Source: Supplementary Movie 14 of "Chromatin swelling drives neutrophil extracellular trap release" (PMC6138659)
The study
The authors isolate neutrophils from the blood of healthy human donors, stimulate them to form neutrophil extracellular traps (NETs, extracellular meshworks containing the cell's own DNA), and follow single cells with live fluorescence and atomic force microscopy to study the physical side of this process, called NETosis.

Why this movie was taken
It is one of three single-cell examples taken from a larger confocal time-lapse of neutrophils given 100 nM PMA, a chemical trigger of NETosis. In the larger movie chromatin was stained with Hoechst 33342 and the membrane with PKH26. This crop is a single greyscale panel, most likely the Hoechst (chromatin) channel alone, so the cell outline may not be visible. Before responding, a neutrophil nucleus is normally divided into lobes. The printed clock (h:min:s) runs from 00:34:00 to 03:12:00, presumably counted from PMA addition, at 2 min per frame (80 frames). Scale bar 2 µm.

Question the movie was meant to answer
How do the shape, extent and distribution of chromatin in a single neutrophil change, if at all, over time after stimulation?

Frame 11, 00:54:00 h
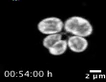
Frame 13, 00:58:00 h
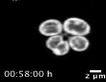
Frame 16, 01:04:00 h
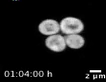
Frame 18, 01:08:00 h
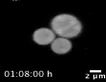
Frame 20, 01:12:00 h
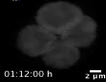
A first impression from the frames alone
Lobes of one nucleus swell one at a time, in an all-or-none way. At 01:10 one lobe has more than doubled in area and lost most of its brightness, while two adjoining bodies keep their size and brightness. All are swollen at 01:12. All lobes had already become even in texture, so loosened chromatin alone did not trigger swelling. Each lobe seems to have its own failure threshold despite sharing a nucleus through thin bridges. This looks like brittle mechanical failure of separate shells, not a graded cell-wide chemical change. The mechanism is inference.

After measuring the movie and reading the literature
One nuclear lobe swelled before its neighbours, once
In one of six closely followed white blood cells forming DNA traps, one lobe of the nucleus ballooned and dimmed while the other lobes were still tight and bright, probably for less than two minutes; lobes of the other cells swelled nearly together, so this is a single snapshot of a head start, not a rule.

What the claim needs most cannot be tested here: there is no envelope marker in the movie, and images are two minutes apart. Same-time evidence from Movie 1 also limits it.

When a neutrophil is driven into NETosis, its lobed nucleus compacts and evens out, then swells until it fills the cell. In this one cell, one lobe was caught ahead. At 01:08 the lower lobe measured 9.2 µm2 at grey 135; at 01:10 it measured 21.0 µm2 at grey 51, with its summed signal unchanged. The left body went from 9.4 to 10.0 µm2 and stayed bright, and so did the upper-right body. At 01:12 all were dilute. Swollen and compact chromatin share image rows, and the compact bodies have no dim halo, so neither a single scan-line switch nor a simple projection explains it. The upper-right body is probably two stacked lobes (inference), so one of four led.

Several measurements go against a wider reading. Movie 1, the same cell with the same clock, shows all four lobes swollen at 01:10. The two files are not the same exposure; if Movie 14's came first, which is inference, the lag was under two minutes. The lobe did not finish in one step, growing on to about 29 µm2. And it is 1 of 6 confocal cells: the other five dim with their lobes nearly together, several over 3-4 frames. Sampled lobe by lobe, cells F, C and A reached ratios of 1.52, 1.39 and 1.28, against about 2.5 here. None of 33 wide-field cells passed, though that test is insensitive.

The best explanation is envelope failure starting in one lobe (about 50%). In fixed cells, the source paper shows lamin B1 around each lobe, torn on part of the nucleus at the start of expansion, with some lobes out and another still enclosed, and its text says it tears on at least one site. A near-simultaneous trigger with lobes seconds apart is the main rival (about 30%). Brittle failure, separate thresholds and the absence of a chemical trigger are untested.

Fig. 2d uses this cell but leaves out the 01:10 picture and reads the swelling as isomorphic. Figs 1 and 6 treat whole nuclei. The searches found no paper timing lobes separately, but Thiam 2020, the likeliest place, could not be opened. What is left as new is one live picture of one lobe leading: a new case of a known kind, worth a fast two-colour movie.

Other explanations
1. Near-simultaneous cell-wide trigger, snapshot catching lobes seconds apart: about 0.3. For: Movie 1 shows all four swollen at the same clock; 5 of 5 other confocal cells swell nearly together; the lower lobe lies later in the raster. Against: 135 v 50 within the same rows; a real lag, however short, remains. 2. Composite or processing artefact: about 0.12. For: Movies 1 and 14 disagree at frames 17 and 19; Movie 13 lags Movie 1 at frame 15. Against: same-row coexistence, no compact lower lobe and no halo at frame 19. 3. Lobe merely out of focus: under 0.05; its rim is sharp, its area doubled and its level matches the next frame. 4. Uneven enzyme activity or lamina cleavage rather than mechanical failure: compatible with the leading explanation and not separable here.

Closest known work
PMC6138659 (source, opened) is nearest: same cell, local lamin B1 tearing with some lobes out and others enclosed in fixed cells; left as new is only one live frame of one lobe leading. PMC11384698 (opened): nesprin-1 loss with later lamin B receptor breakdown weakens the envelope; no timing of separate lobes in the passages read. PMC7132277 (Thiam 2020, could not be opened): nuclear envelope rupture in NETosis by its title; remains untested and could contain this. PMC10418979 and PMC8928808: abstract openings only, not opened.

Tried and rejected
Rescaling: neighbours keep their grey level in the same frame. Clipping: none. Copy of frame 18 in the upper part: bodies shift about 2 px. Single raster switch: same-row coexistence. Projection: no halo. First watershed split bodies wrongly; replaced by the seeded version. Movie 3 test (cut-off 1.3 times the pre-swelling index, written into the script before the result): shrunk Movie 14 as positive control gives 2.67 over 1.74, but I did not model the full wide-field blur and Movie 3's own baseline is 2.15, so the negative is weak; cells 33 and 30 look mildly uneven by eye. Index values above 1.85 in cell A before or at onset (4.48, 3.85, 1.96 at frames 11-13) come from gaps between lobes or lobes out of plane; hand-placed lobe samples there give at most 1.28.

